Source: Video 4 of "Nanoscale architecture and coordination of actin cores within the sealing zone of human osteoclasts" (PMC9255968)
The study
The authors use super-resolution microscopy to examine how actin structures and adhesion proteins are arranged, and how they change over time, in the sealing zone. This is the actin-rich structure, built of podosomes (actin cores with adhesion proteins), that human osteoclasts form against bone.

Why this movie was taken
It follows F-actin and an adhesion protein together in a living cell. A human osteoclast, derived from blood monocytes and plated on a bovine bone slice, expresses LifeAct-mCherry (F-actin) and paxillin-GFP (adhesion complexes) from lentiviruses. No drug treatment is mentioned. Imaging is by random illumination microscopy (RIM). Three panels show the same field: left, Lifeact-mCh in grey; middle, Paxillin-GFP in grey; right, merge with LifeAct red and paxillin green. Images are 9 s apart; the printed clock runs from 0 to 189 s (the caption says 160 s). Scale bar 5 µm.

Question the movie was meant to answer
How are F-actin and paxillin distributed in the sealing zone, do their intensities change over time, and is there any relation between the two?

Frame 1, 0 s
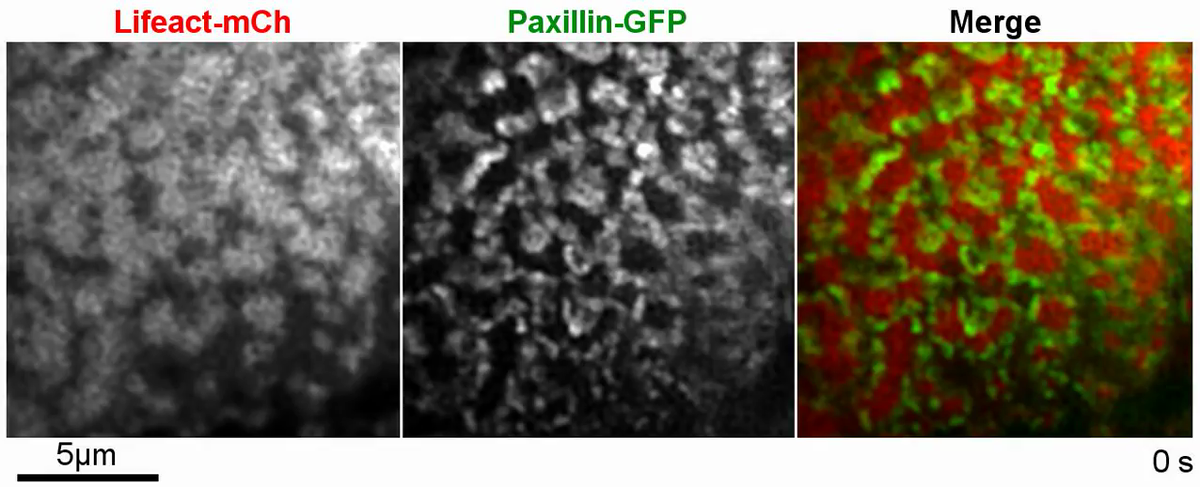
The osteoclast is gripping bone with its sealing zone, the adhesive actin belt that encloses the patch where the cell secretes acid and proteases to resorb the matrix. Its units are podosomes. From other work, each has a core of branched, Arp2/3-dependent F-actin that pushes on the substrate. In dendritic cells, vinculin-bound filaments link the core to surrounding adhesions, and myosin IIA sits on a separate set of cables between cores (PMC6858452). Podosomes of osteoclasts on glass have half-lives of 2–4 min (PMC5070766), so 9 s sampling can test whether actin and paxillin fluctuate, and whether they do so together.

At the start, the two proteins occupy largely complementary territories. LifeAct marks crowded F-actin patches, many about 1–2 µm across. Single cores are about 0.3 µm wide (PMC1779809), so most patches are probably groups of cores. Paxillin fills the gaps between them as a mesh of arcs, short bars and partial rings, with few patches fully encircled. Paxillin is also uneven: some clusters are very bright, and some rings surround places with little actin, which could be adhesions outlasting or preceding a core. Both signals fade toward one corner, probably near the margin of the actin-rich zone, though bone relief could also take it out of focus. One frame cannot show turnover or coupling.

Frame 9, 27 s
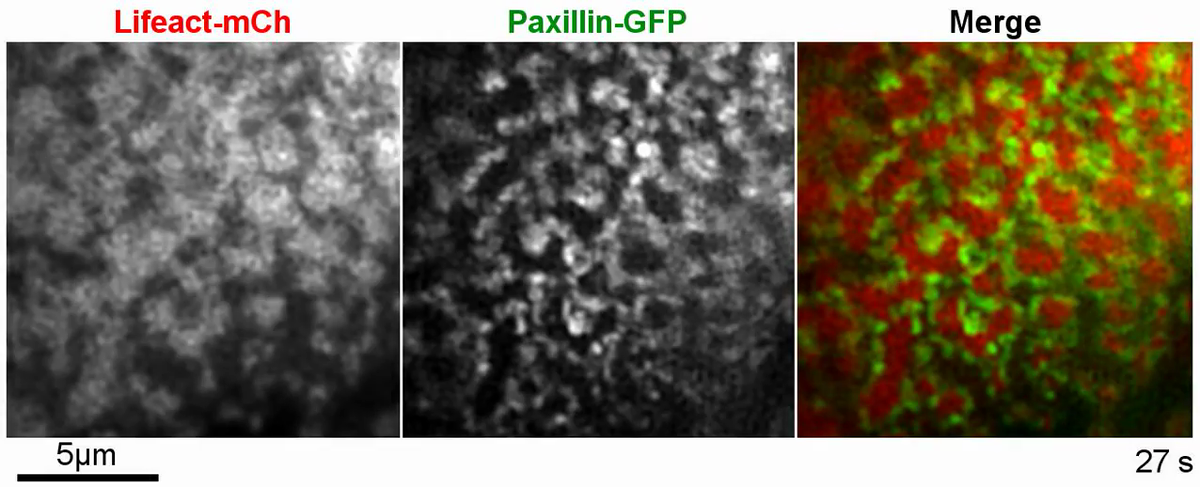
The osteoclast is remodelling its adhesions locally while the belt's overall layout holds: most F-actin patches keep their positions over 27 s, with paxillin still filling the gaps. Of the two, the paxillin mesh keeps its pattern better (correlation with the start about 0.92, against 0.78 for F-actin), so the cores are the more restless part. The long adhesion bar in the upper-left part of the zone stays strong to about 9 s, then fades, whereas a cluster near the centre brightens and the open loop beside it closes into a fuller ring. The loss is regional: paxillin and, more mildly, F-actin decline across several micrometres around the bar. Gain elsewhere means bleaching cannot explain everything, although a local focus change could contribute.

F-actin also spreads and strengthens around the brightening central cluster, while the patch beside the fading bar weakens slightly. Across the field, local changes in the two proteins tend to share direction (correlation about 0.5), which hints at coupling, perhaps core growth loading nearby integrins and recruiting paxillin. Exceptions exist. The ring still encloses little actin, and one very bright paxillin spot stays constant while F-actin there rises by about a quarter.

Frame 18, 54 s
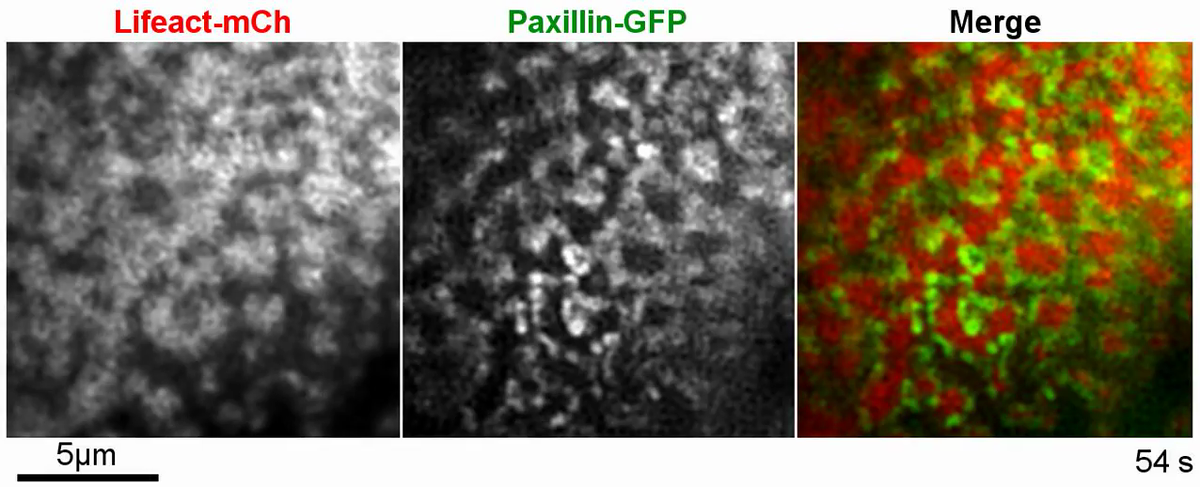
The sealing zone keeps its mosaic while individual sites drift apart in adhesion strength. The central paxillin ring brightens and thickens, mostly by 45 s, and a short row of paxillin beads beside the cluster below it sharpens. Paxillin meanwhile stays low or declines across the upper-left region: the long bar drops to its lowest by 36 s and stays faint, and a compact cluster above it keeps fading. Each frame's brightness is scaled separately, so only changes relative to neighbouring sites can be read; gain beside loss points to local recruitment and release.

The actin evidence mostly favours coupling. The F-actin patch next to the fading upper-left cluster shrinks and breaks up as paxillin falls, as expected if a weakening core lowers the load on its integrins. The ring's own centre stays actin-poor, but F-actin immediately around it strengthens by about a quarter as the ring gains paxillin, so this adhesion may draw tension from neighbouring cores rather than one of its own. Against this, a patch near the faint bar strengthens without the bar recovering, so coupling may be delayed or act across groups of cores.

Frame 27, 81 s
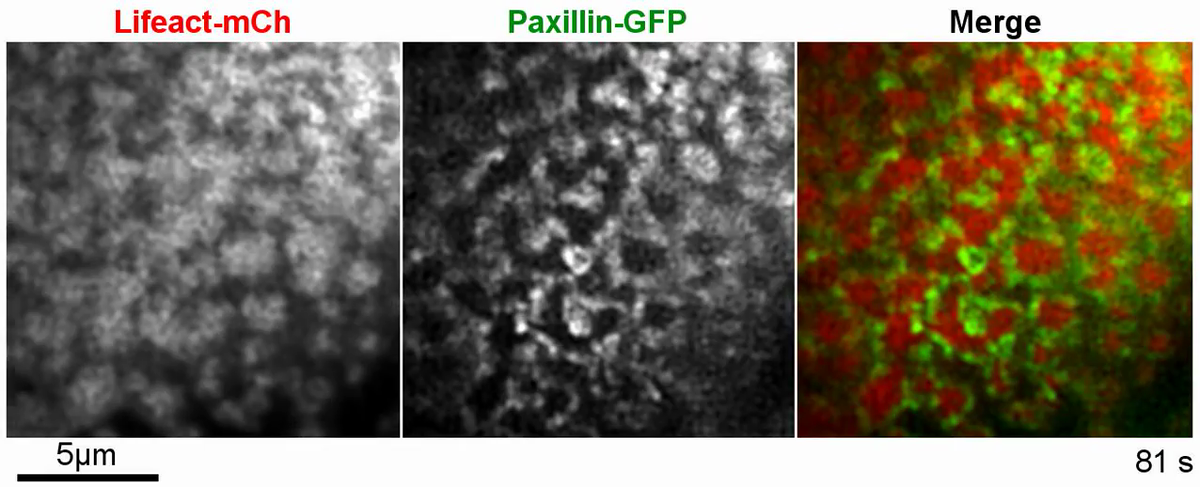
The sealing zone keeps its mosaic, but individual adhesions are being dismantled or reinforced within tens of seconds. The very bright paxillin spot that had outlasted its neighbours is still strong at 72 s, then spreads and loses about a third of its contrast by 81 s. F-actin at the same site peaks near 63 s and is already falling by 72 s, so here core loss may precede adhesion loss. The row of paxillin beads also fades, leaving mainly its lowest member, while thin arcs below it become more continuous. The central ring persists with a more angular outline, perhaps because neighbouring cores pull on it unevenly.

The clearest gain lies near the upper-right margin of the field, where paxillin clusters brighten as F-actin around them strengthens, so the two proteins can also rise together. F-actin reorganises elsewhere. The patch in the lower-left part of the zone becomes rounder and more compact. The block right of the central ring is densest at about 63–72 s and then eases, and a broad patch above it weakens and loses definition, with little change in the paxillin around either. Coupling is therefore common but not uniform.

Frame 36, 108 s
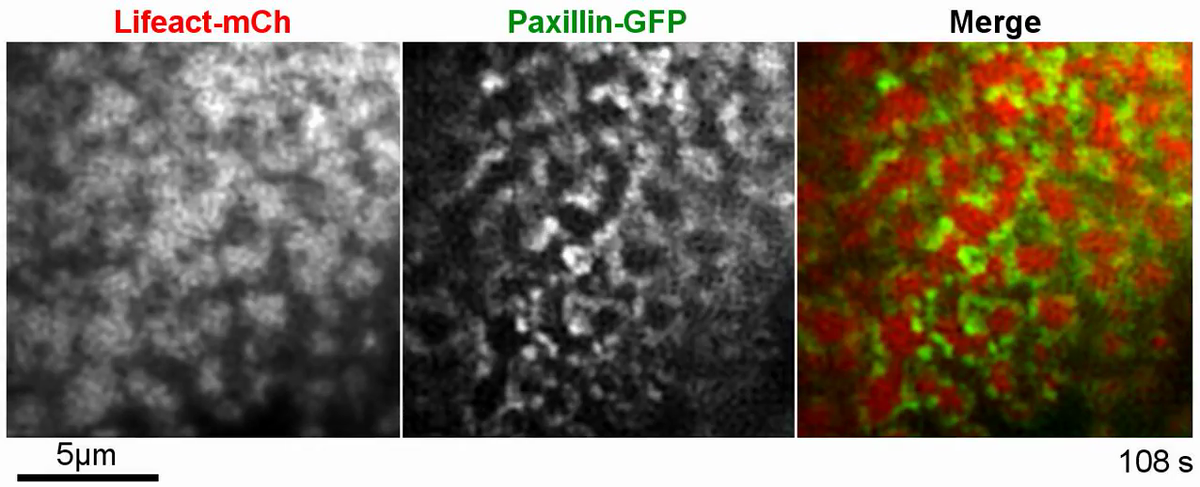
The sealing zone now gives clearer support for local coupling, because F-actin and paxillin rise together at two neighbouring sites. Just up and to the left of the central ring, diffuse paxillin condenses from 90 s into a compact, bright bar by 108 s, while the F-actin patch wedged between it and the ring becomes denser. In the upper-left region, the small paxillin cluster that had faded earlier regains strength, by about 60%, as the F-actin patch below it enlarges and brightens by about half. Growing cores probably load adjacent integrins, although adhesions could equally promote actin assembly.

The relation is still not uniform: right of centre, the broad F-actin patch that had weakened by 81 s recovers, while the rounded paxillin cluster above it loses its outline and dims. The patch's fall and return in place suggests that core actin fluctuates within persistent sites.

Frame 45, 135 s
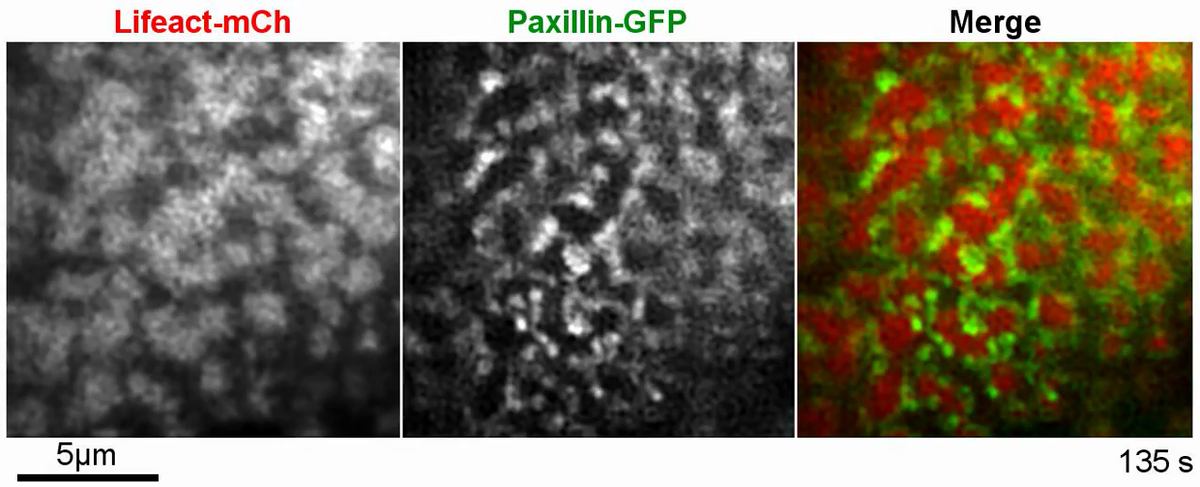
The osteoclast is reinforcing an old adhesion site rather than building a new one: the long upper-left paxillin bar, which faded early in the movie, regains strength in place, rising steadily by about a third between 108 and 135 s. Beside it, F-actin that was in separate pieces fills in to a denser, more continuous patch over the same period. This adds a third site where both proteins rise together, consistent with growing cores loading nearby integrins, although 9 s sampling does not show which leads. The bar's recovery also means bleaching cannot account for its earlier loss.

The central ring changes form. Its opening fills with paxillin between 117 and 135 s, so it becomes a compact spot, while LifeAct there rises to about three quarters of the surrounding level. The adhesion may be condensing between closing cores, although blur could add to the actin gain. The compact F-actin patch just right of it sinks to its lowest level at 126–135 s, while the paxillin strip between them strengthens, so not every site is coupled in the same sense. Near the upper right, paxillin declines markedly and F-actin falls at the same places, although one adjacent F-actin patch intensifies.

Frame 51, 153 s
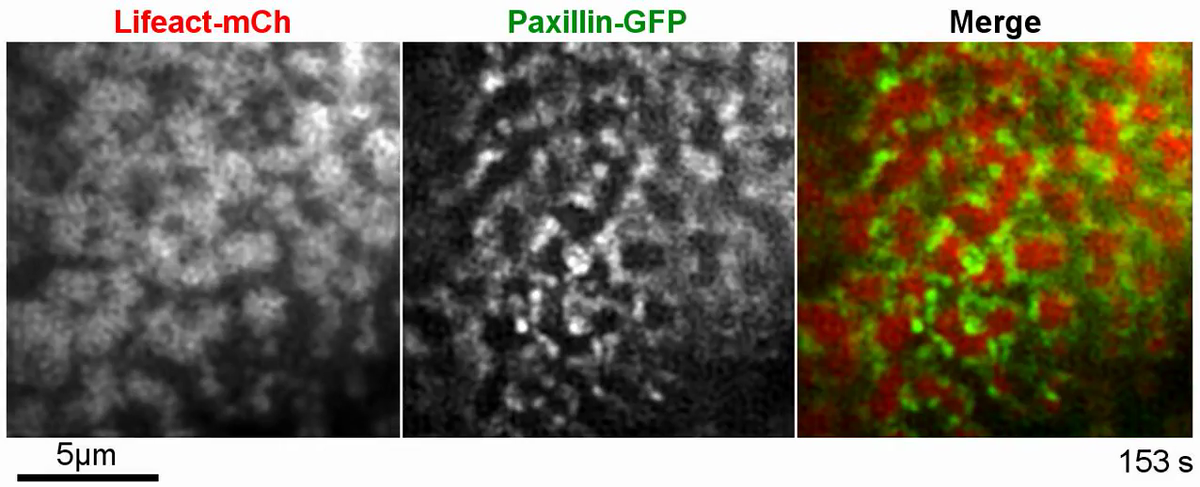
The osteoclast is now both dismantling and rebuilding actin cores at established sites. In the upper centre of the zone, two neighbouring F-actin patches and the paxillin arc between them weaken together by 144 s, and beside the long upper-left bar both proteins subside by 153 s. Joint loss complements the earlier joint gains, as expected if weakening cores unload nearby integrins.

The patch right of the central ring does the reverse: having shrunk earlier, it returns by 144 s as a broader, denser F-actin block, and paxillin remains excluded from it. The paxillin strip between block and ring persists, and the former ring stays a mostly filled, bright spot with only a faint opening.

Just above the ring, a solid F-actin patch hollows out by 144 s while its rim persists or strengthens, and the paxillin cap above it holds its level. Paxillin does not fill the hollow, so this is probably partial core disassembly, or separation of clustered cores, rather than adhesion replacing actin. It is also a site where core actin falls without loss of the neighbouring adhesion.

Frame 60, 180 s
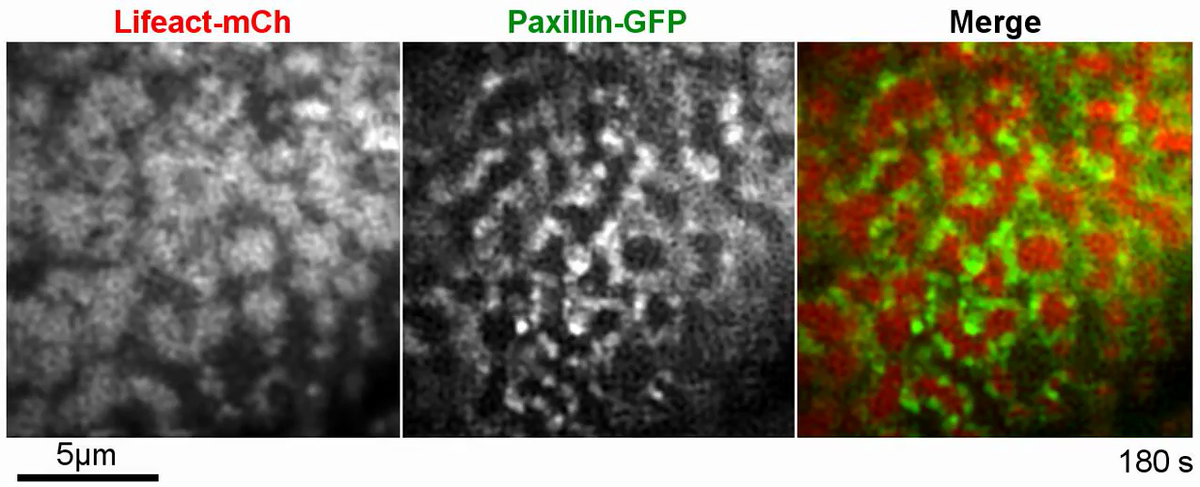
The osteoclast is consolidating some actin cores and reinforcing the adhesions around them. The F-actin block right of the central ring rounds up into a compact patch between 153 and 180 s, and paxillin rises on all its sides into a more complete rim with a sharply dark centre. This fits a strengthening core loading a shell of integrins, though only geometry is visible, not force. The very bright paxillin spot lost earlier in the movie also re-forms at or beside its old place as F-actin there increases, another joint recovery. In the upper centre, where both proteins had weakened, the order differs: a paxillin cluster just below brightens by 162 s, F-actin refills mainly by 180 s, and the paxillin arc between the patches does not return.

Near the upper right, a broad F-actin patch breaks up and leaves a smaller dense remnant, while paxillin gathers beside it, so adhesion can also rise as total local actin falls. The bright paxillin cluster at the upper left fades although its F-actin neighbour persists. The central paxillin spot, once an open ring, stays filled and bright, which would suit an adhesion cluster shared by surrounding cores.

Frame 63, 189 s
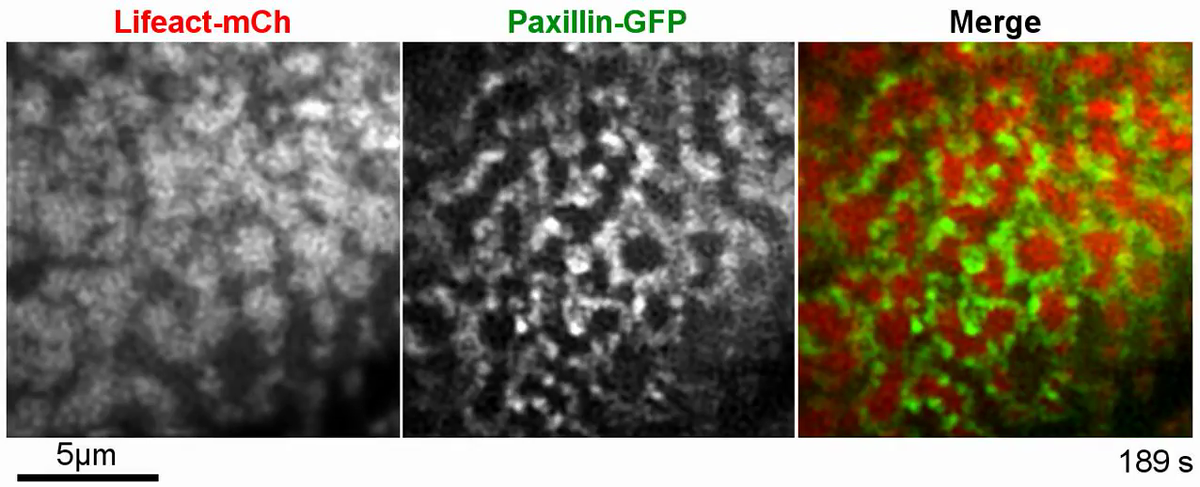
The osteoclast is holding its sealing-zone layout while paxillin becomes more clearly organised around established cores. The rim around the compact F-actin block right of the central ring is now nearly continuous. The F-actin patch to its right persists, and its paxillin-poor centre darkens within a partial rim, so a second core is probably gaining an adhesion shell. Higher up, diffuse paxillin resolves into a short vertical row of beads, while the bright pair beside it dims slightly. Paxillin is crisper overall as LifeAct softens, so part of this one-step gain may be optical.

Across the movie, the mosaic partly outlasts the fluctuations of its parts. The paxillin mesh keeps more of its starting pattern (correlation about 0.7) than the F-actin patches do (about 0.5), and both proteins rise and fall over tens of seconds in complementary territories. Their local changes are correlated in nearly every part of the field, most strongly within one 9 s step and within about 1–2 µm, although some sites diverge. That supports local, variable coupling, plausibly through core-generated load on integrins. Force was not measured, 9 s sampling does not resolve which protein leads, and a focus change shared by both channels could add to the correlation.

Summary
The osteoclast holds onto bone with a mosaic of F-actin podosome cores, many probably grouped, with paxillin adhesions filling the spaces between them. From other work, Arp2/3-driven cores push on the substrate while filaments link them to surrounding adhesions and myosin-bearing cables join neighbouring cores (PMC6858452, dendritic cells). Over 189 s the paxillin mesh keeps much of its pattern, the F-actin patches less, and the parts strengthen and weaken within tens of seconds. Across the upper-left region both proteins sink to a low near 63–72 s and recover by 126–144 s; the long paxillin bar there fades by 36 s and regains strength in place by 135 s. The central paxillin ring thickens by 45 s around an actin-poor centre, then fills to a compact spot by 135 s. A very bright paxillin spot dims from 81 s, after F-actin there begins to fall, and re-forms with F-actin by 180–189 s. Right of the ring, an F-actin block peaks near 63 s, is lowest at 126–135 s, returns by 144 s and rounds up by 180 s inside a nearly complete paxillin rim. The cell thus appears to keep its grip by renewing sites piecemeal.

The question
The movie answers this largely. Distribution is clear: F-actin and paxillin occupy complementary, interlocking territories in every frame. Both intensities change. Frames are brightness-scaled individually, so overall trends and bleaching cannot be read, but local gains beside losses and recoveries in place are real changes relative to neighbours. The two proteins are related: their local fluctuations correlate positively (about 0.45, in 35 of 36 subregions; about 0 when one channel is displaced), the link is strongest within one 9 s step, and it fades over about 1–2 µm. About 0.28 remains after removing changes broader than about 2 µm. Coupling is partial, since some sites diverge, such as the hollowing patch at 144 s and the breaking-up patch near the upper right at 180 s. Which protein leads is unresolved, and shared focus changes could inflate the correlation. In dendritic cells, F-actin and vinculin also fluctuate together (PMC10202956) and neighbouring podosomes are coordinated (PMC5062568).

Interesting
1. The central paxillin ring persists around little actin for about 117 s, then fills in. It may be an adhesion node shared by neighbouring cores, because F-actin around it strengthens as it gains paxillin by 54 s. Confidence is moderate for the structure, low for the function, since a core could lie out of focus. Three-dimensional imaging, then ablation of one neighbouring core, would test this.

2. The upper-left region, about 5 µm wide, dims and recovers in both proteins, and its bar returns in the same place. Groups of cores may weaken and strengthen together, with integrins or bone features marking sites for reuse. Confidence is moderate for the recovery, low for the cause; LifeAct detail there does not blur as it dims, which argues against simple defocus. Imaging integrin β3 with paxillin, a focus reference and a map of the bone surface would help.

3. The F-actin block rounds up as its paxillin rim becomes complete (153–189 s). Core consolidation may organise its adhesion shell, or the reverse. Confidence is moderate for the pairing, since the rim strengthens by 171 s, before paxillin becomes crisper overall at 189 s, but low for the cause: this is one main site. Faster imaging with mild, acute Arp2/3 or myosin II inhibition could help separate the two.

